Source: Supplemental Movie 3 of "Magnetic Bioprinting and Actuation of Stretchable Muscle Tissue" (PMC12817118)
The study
The authors load muscle precursor cells with iron oxide nanoparticles, gather them with magnetic micropatterns into scaffold-free, wrench-shaped tissues (a central fiber with a clamp at each end), and clip the clamps onto two facing magnetized steel needles in a soft silicone chamber, to test how shape and mechanical load affect muscle maturation.

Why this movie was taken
It illustrates the stretching system. After a night on the coated needles the magnets are removed; on day 1 a translation stage pulls the chip, moving the needles apart in one continuous deformation within about 1 min. The protocols use 50% or 100% strain; the value for this movie is not stated. The cells are probably C2C12 mouse myoblasts (not stated for the movie). Single view from above in ordinary light, no fluorescent marker; colour is not a reporter. The needles (0.6 mm wide) enter from left and right, with the tissue between them. Scale bar 1 mm; no clock, frame interval not given.

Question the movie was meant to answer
How do the tissue and its attachment to the needles respond when the needles are moved apart?

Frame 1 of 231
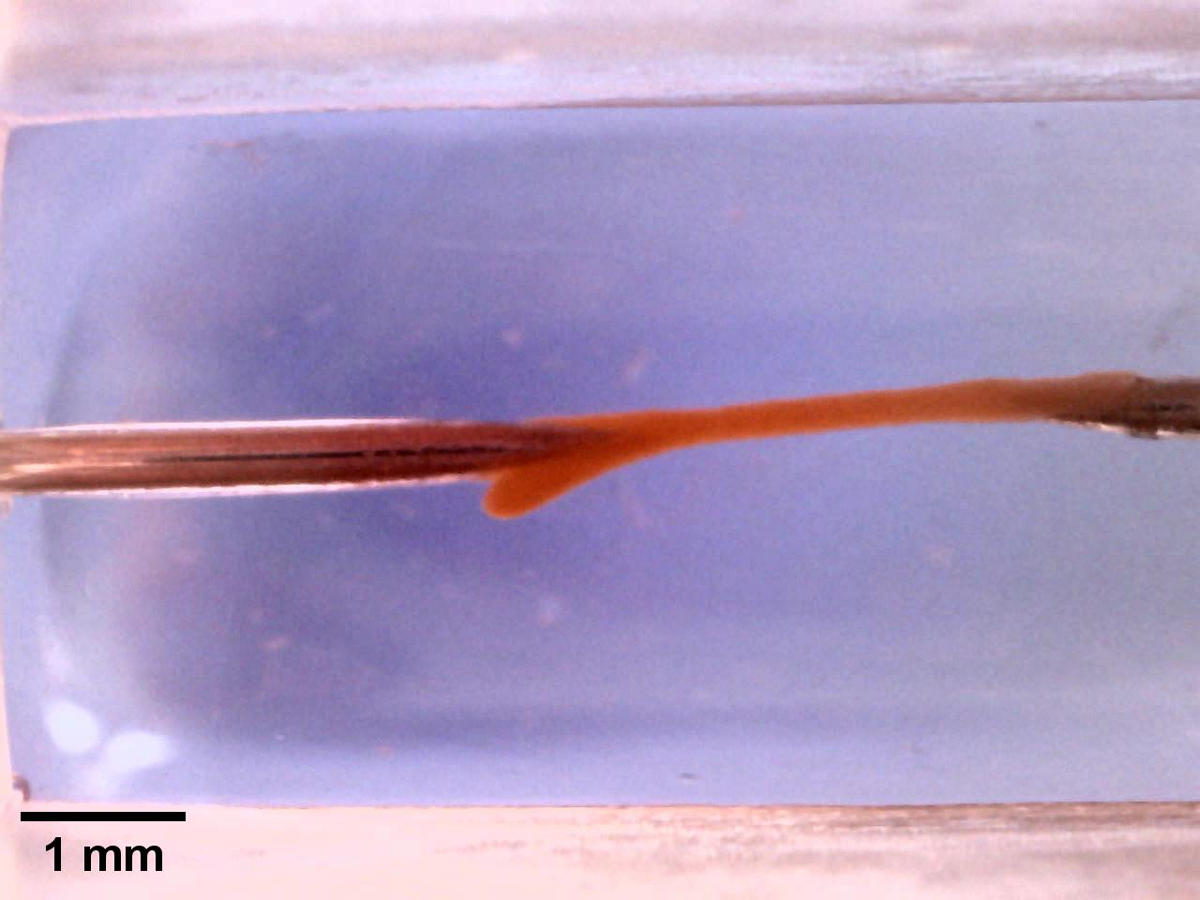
The tissue is a scaffold-free cable of muscle precursors, probably C2C12 myoblasts, held together by the cells' own contacts. In magnetically formed C2C12 aggregates, cell–cell adhesion, actin organisation and actomyosin contractility together set stiffness and surface tension [PMC9754632]; integrins presumably add a hold on the matrix the cells secrete and on the coated needles. Anchoring both ends lets this contractility build tension along the fiber, a cue known to align myoblasts and favour their fusion into myotubes. With the magnets removed, the clamps presumably hold by adhesion and by their grip on the needles, perhaps helped by residual magnetism acting on the iron-loaded cells. The pull will test whether the fiber lengthens, tears, or slips off.

For now the tissue is intact and bridges both needles. Its cells have compacted into a smooth, continuous fiber about 0.22 mm thick, whose slender part spans about 2.3 mm between the clamps; the whole tissue, clamp end to clamp end, is about 4 mm long. It does not sag, which fits a cable under some tension, although stiffness alone could keep it straight. The two anchorages differ: at the right needle the clamp lies closely along the tip, whereas at the left one arm follows the needle and the other projects beside it with a rounded, apparently free end. The left clamp may therefore carry load over less contact area, making it my guess for the weaker attachment. A single frame cannot show whether stretching has begun.

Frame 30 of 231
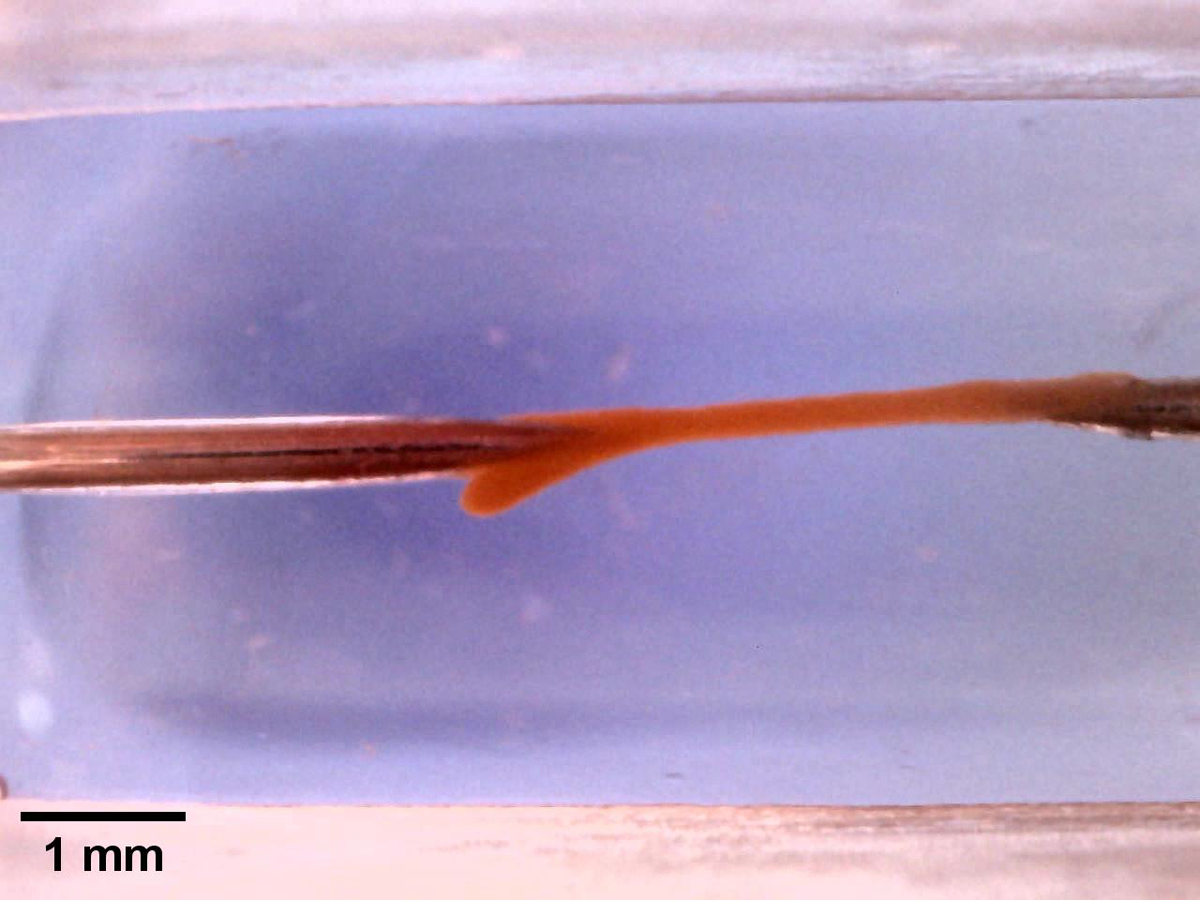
The fiber has just begun to lengthen, and both clamps hold. It stays still for roughly the first two thirds of the interval. Then the left clamp, with its free arm, is carried outward by about 0.13 mm while the right clamp follows by only about 0.03 mm the same way, so the roughly 2.3 mm of slender fiber gains about 0.1 mm, or 4%. Since the left end moved about four times as far as the right, the tissue extended rather than drifting as a whole.

At this small strain the cells are probably deforming passively, with their actin cortex, cell–cell junctions and matrix sharing the load. Taking up slack could add a little, though the fiber was already nearly straight. The pull looks too recent for much active remodelling. The fiber shows no neck or tear, and its thinning is only about 2%, as expected for so small a strain.

The free arm has not swung or shortened, so nothing yet supports my guess that the left attachment is weaker, but the load is still low.

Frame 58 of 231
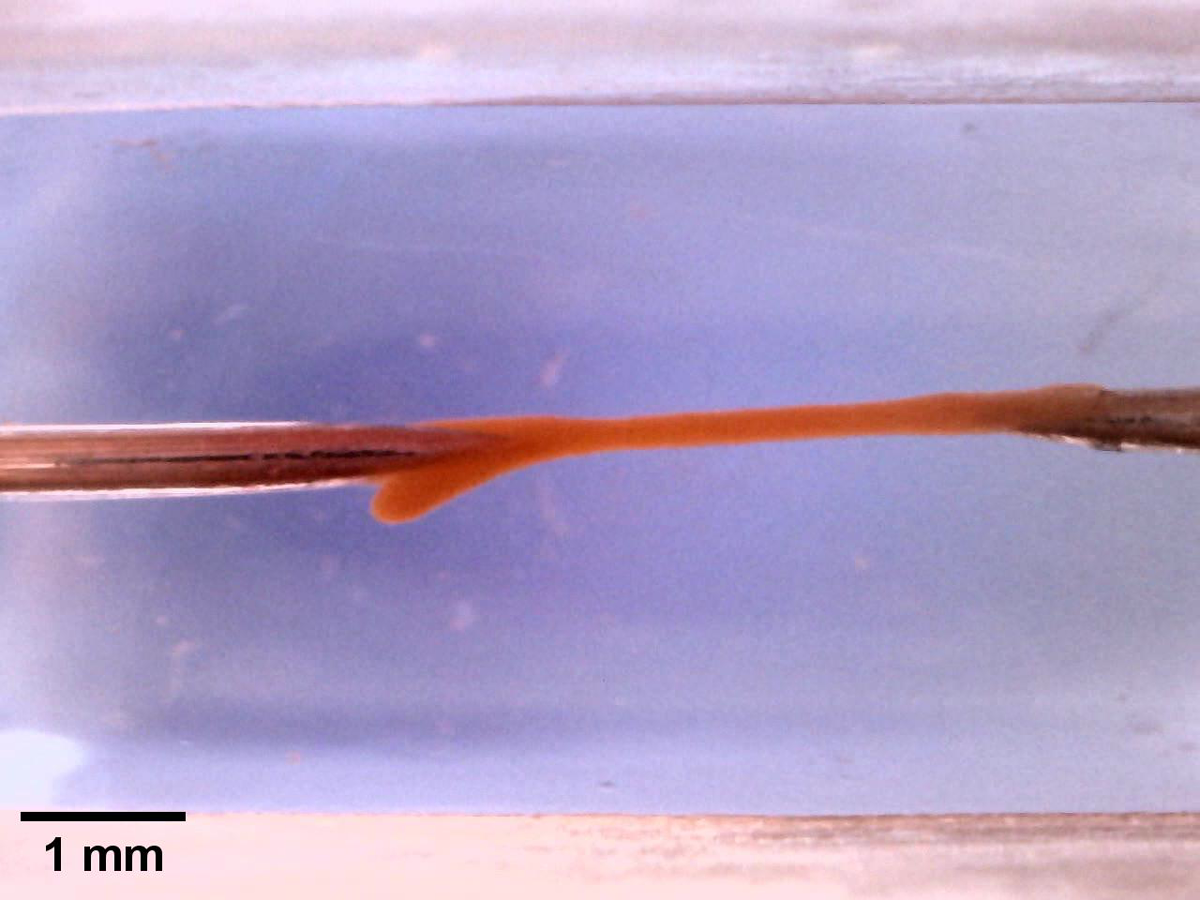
The fiber keeps lengthening with the needles, and both anchorages still transmit the pull. The left clamp travels outward by about 0.53 mm, while the right clamp shifts about 0.19 mm the same way. Part of the motion is therefore a shared shift toward the pulled side, as a stretching chip would give, and the fiber itself gains roughly 0.35 mm. That brings the slender part to about 19% extension, well short of either protocol strain.

The left clamp, including its free arm, keeps pace with the needle without visible sliding, peeling or shortening of the arm. This weakens my guess that it is the weaker hold: the arm lying on the needle seems to suffice at this load.

The fiber stays straight and continuous with no local neck, so its cell–cell junctions and matrix are probably sharing the strain without a weak spot giving way. Cells are likely stretching along the fiber, perhaps with some slipping past neighbours, but single cells are not resolved. The fiber has thinned to about 0.20 mm, close to what constant volume predicts.

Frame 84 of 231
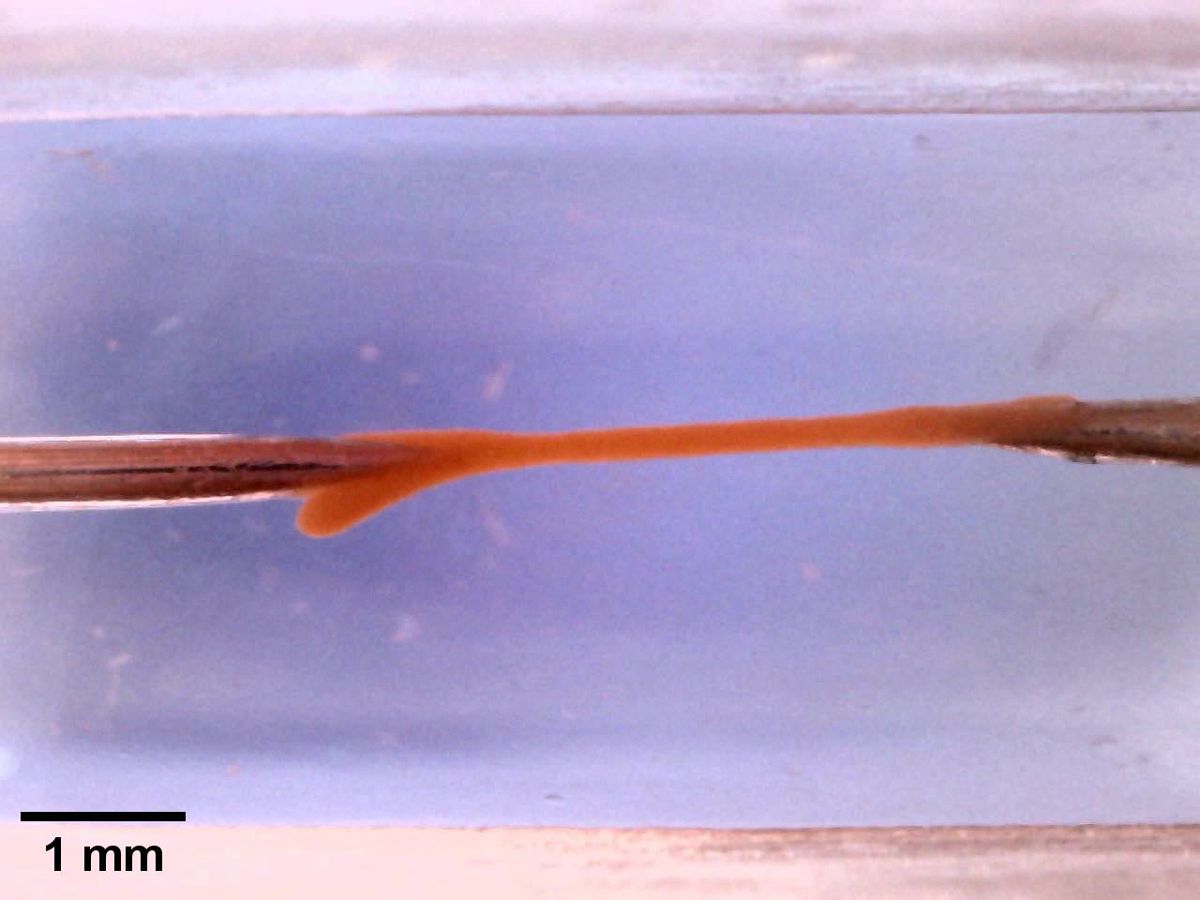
The central fiber continues to stretch while the clamps behave as nearly passive grips. The left clamp moves outward by about 0.45 mm and the right shifts about 0.16 mm the same way, so the slender part gains close to 0.3 mm and its total extension reaches roughly 32%. The clamps keep their shapes, so most of the lengthening falls in the slender part between them, as expected where fewer cells share the same force.

The pull comes in two main steps separated by near-pauses. In suspended epithelial monolayers, stress after a step stretch relaxes to a plateau within about a minute [PMC7029884], so some may relax during such holds, but with both ends fixed that would not show.

The left clamp and its free arm move with the needle surface, further weakening my guess of a poor hold there. The fiber shows no neck or tear, so cell–cell adhesion is still spreading the load; it has thinned by about 11% in all, close to the 13% that constant volume predicts for this extension.

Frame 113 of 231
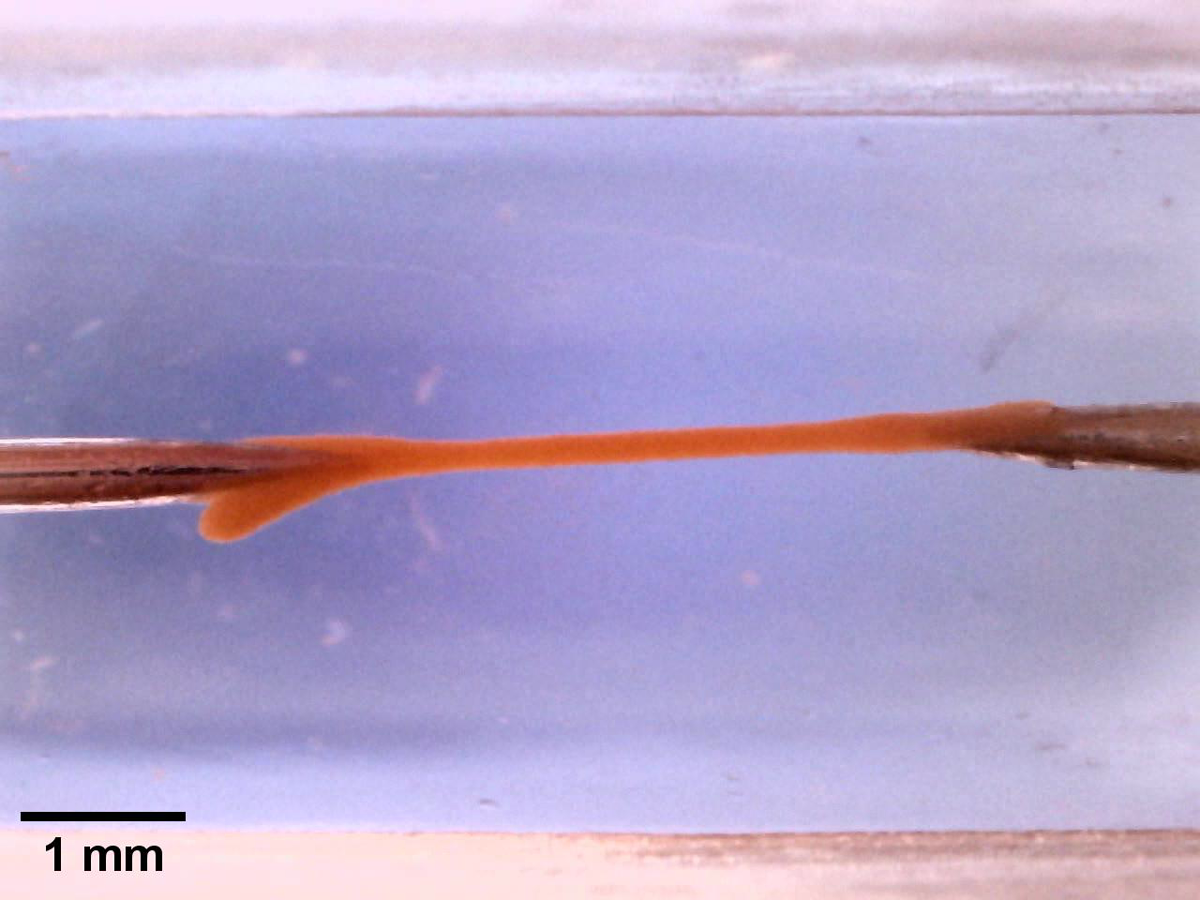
The fiber keeps stretching without failing: the left clamp moves outward by about 0.59 mm and the right shifts about 0.14 mm the same way. The gain of roughly 0.45 mm brings the slender part to about 52% extension, although the whole tissue, clamps included, is only about 30% longer. Whether the lower protocol strain has been reached therefore depends on which length it refers to.

The clamps barely change shape, so the slender fiber carries nearly all of this strain. It is now about 0.18 mm thick, against nearly 0.22 mm at the start, roughly what constant volume predicts. It thins without a local neck, so junctions and matrix still spread the load. Intermediate-filament networks stiffen as they are extended [PMC9228066], and desmin affects the stiffness of C2C12 aggregates [PMC9754632]; either vimentin or desmin may help resist rupture here, alongside some cell sliding.

Lengthening comes in three bursts with slower phases between. These follow the needle, so they reflect the drive rather than cell contraction. The free arm and its clamp show no visible slip along the needle, making a weak left hold still less likely.

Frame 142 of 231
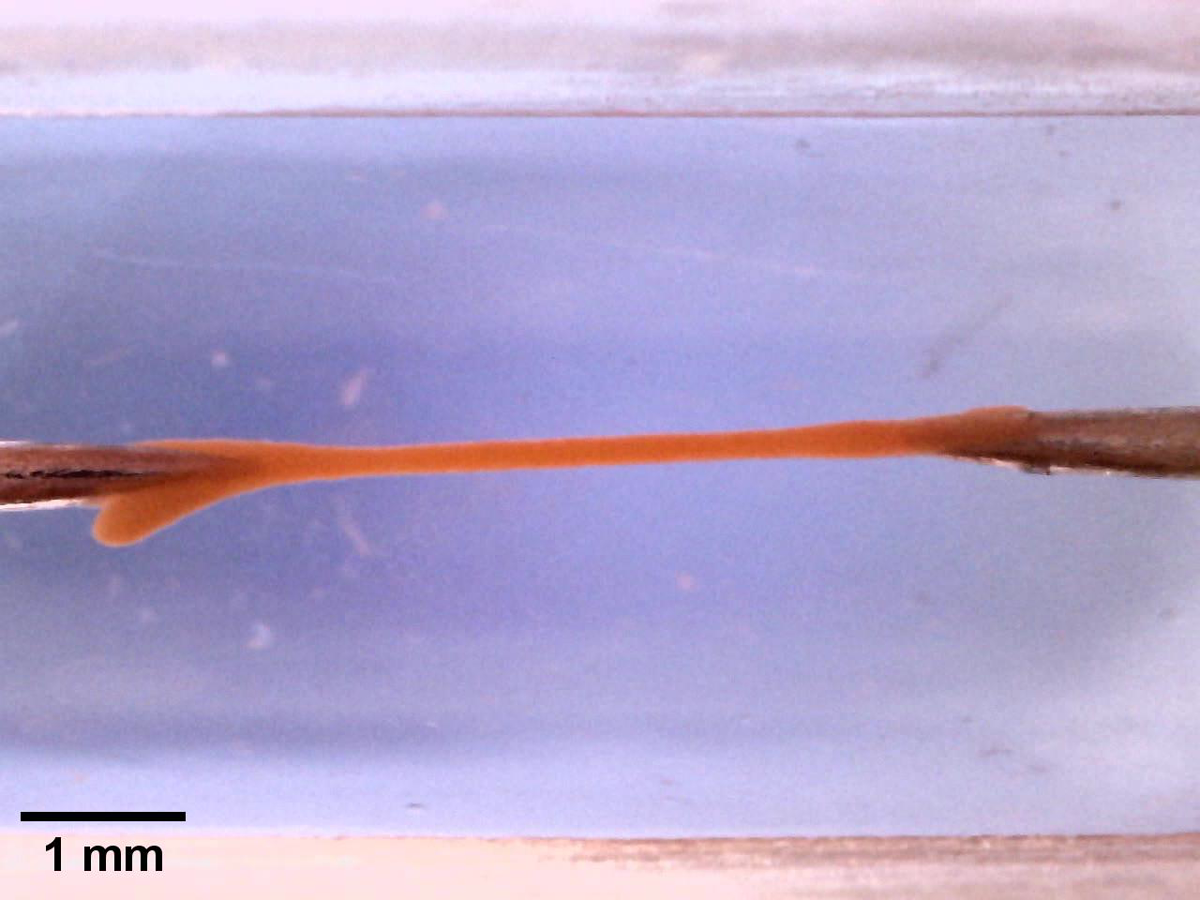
The fiber lengthens well past 50% while remaining whole. The left clamp moves outward by about 0.64 mm and the right shifts about 0.15 mm the same way, so the slender part gains almost 0.5 mm and is now roughly 73% longer than at the start. The whole tissue, with its nearly rigid clamps, is only about 42% longer. If the needles keep moving apart, the 100% protocol becomes the likelier one.

The fiber stays straight and evenly slender, about 0.17 mm thick, slightly more than the 0.16 mm that constant volume predicts for a round fiber. Small surface irregularities that travel with it spread apart at a similar rate along its middle, so the strain is shared rather than concentrated at a weak spot. Stretching each cell by this much is possible, but some neighbours have probably also slid past one another, which only the return length after unloading could reveal.

Marks in the silicone separate by only about 3% while the fiber gains over 10%. The stiff needles probably concentrate the chip's deformation into the gap the tissue bridges. Extension nearly pauses midway, again following the needle, and neither clamp visibly peels or slips.

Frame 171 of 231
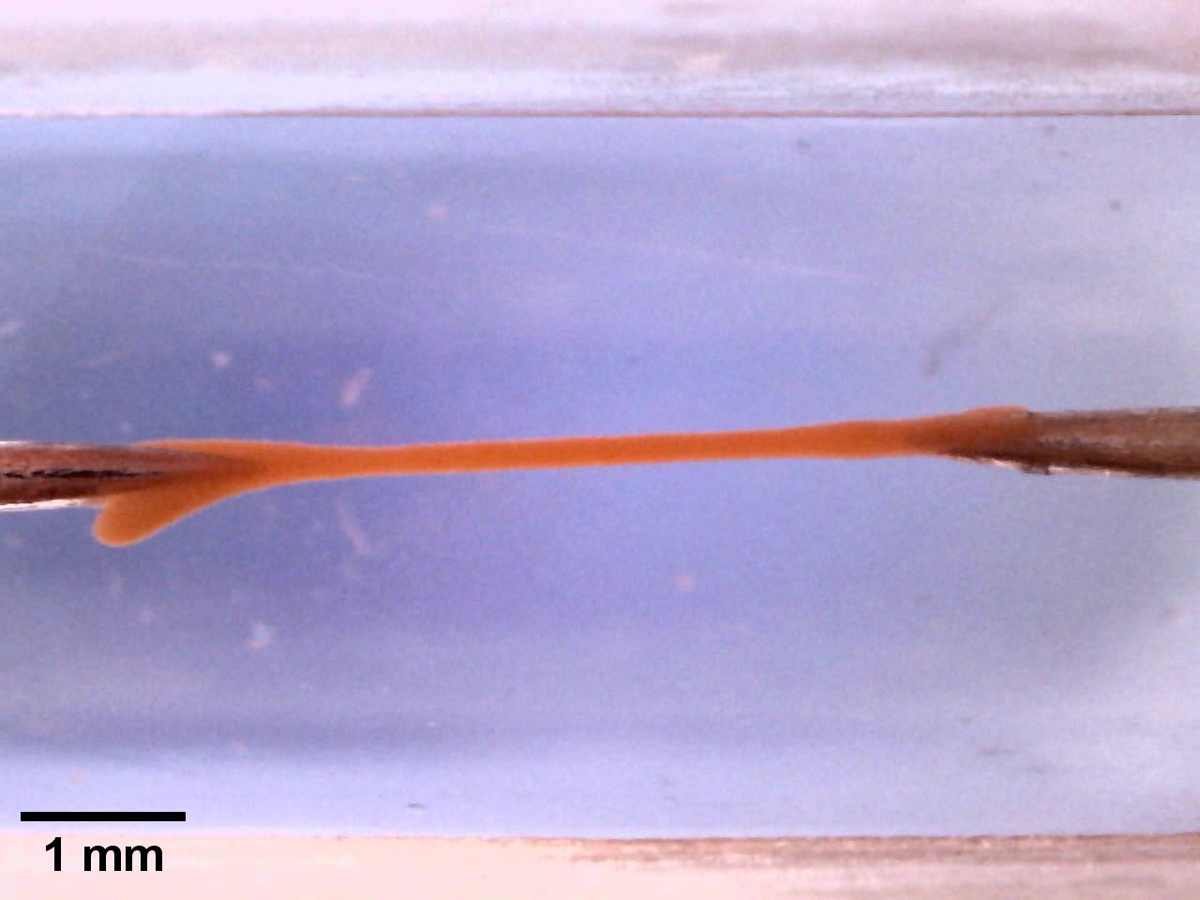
The tissue is now held at constant length, its slender part about 73% beyond its start, and it keeps its hold on both needles. Neither clamp moves visibly over the whole interval, the longest standstill since the pull began, so the stretch has probably ended, or at least paused. The extension is about 42% of the whole tissue, roughly 65% of the apparent gap between needle tips and about 73% of the free fiber; all three lie closer to 50% than to 100%, which puts the 50% protocol back in favour without settling it.

With both ends fixed, any stress relaxation would stay hidden: actin turnover, junction rearrangement and cells sliding past neighbours could lower the force without changing the outline. The fiber stays straight and about 0.17 mm thick, with no growing neck, as delayed failure under sustained load might produce. The left clamp and its free arm neither creep along the needle nor peel, so that anchorage withstands this hold as well as the pull. Alignment and fusion of myoblasts normally take hours to days, so neither would be expected here.

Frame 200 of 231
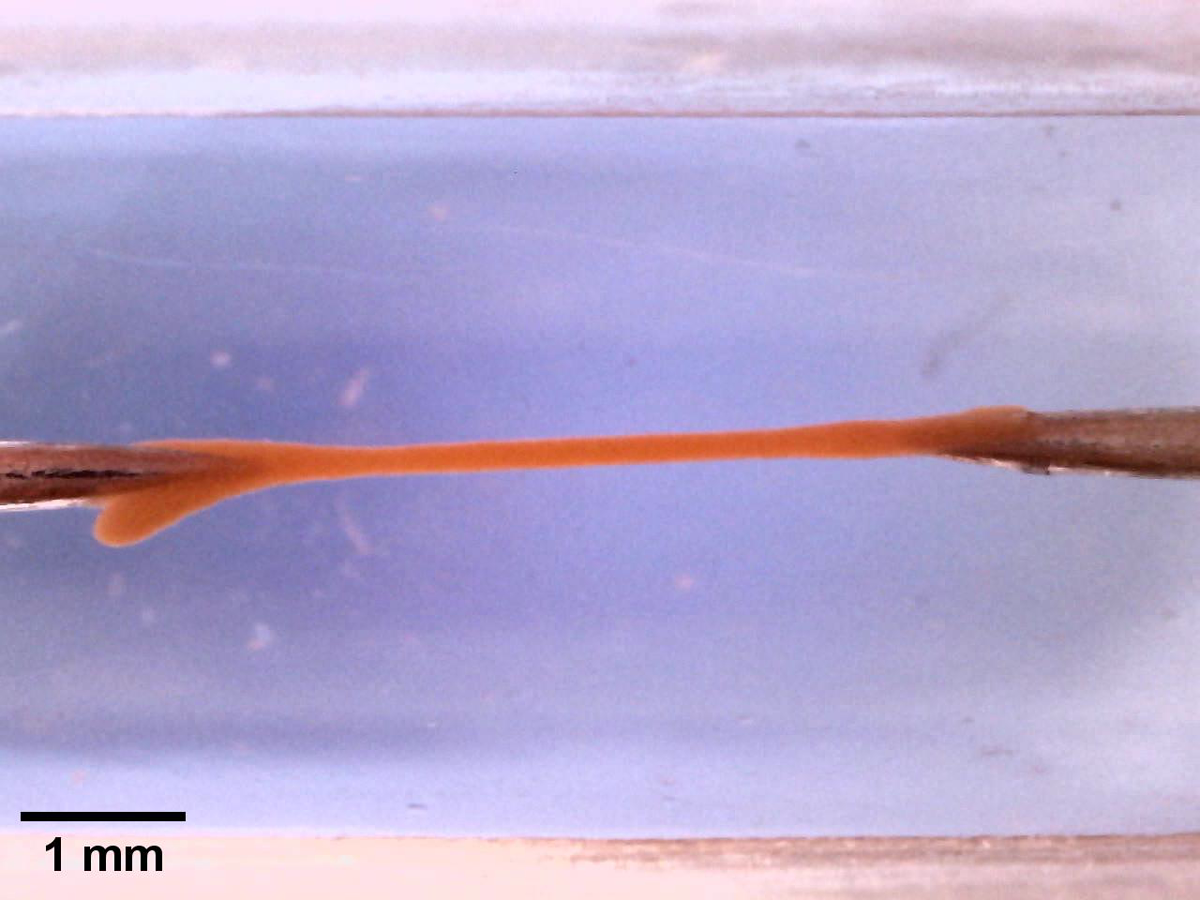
The tissue stays at its stretched length through a second full interval, with no visible change in the fiber or in either anchorage. This strengthens the reading that the pull has ended, closer to the 50% than to the 100% protocol, and makes a mere pause less likely.

The fiber neither necks nor creeps, and neither clamp slides along its needle. The cell–cell junctions, matrix and adhesions to the needles are therefore either strong enough for the sustained load or, just as plausibly, carrying less of it as the tissue relaxes internally. The outline cannot separate these: telling them apart would need a force reading, or watching whether the fiber springs back or goes slack when the needles return.

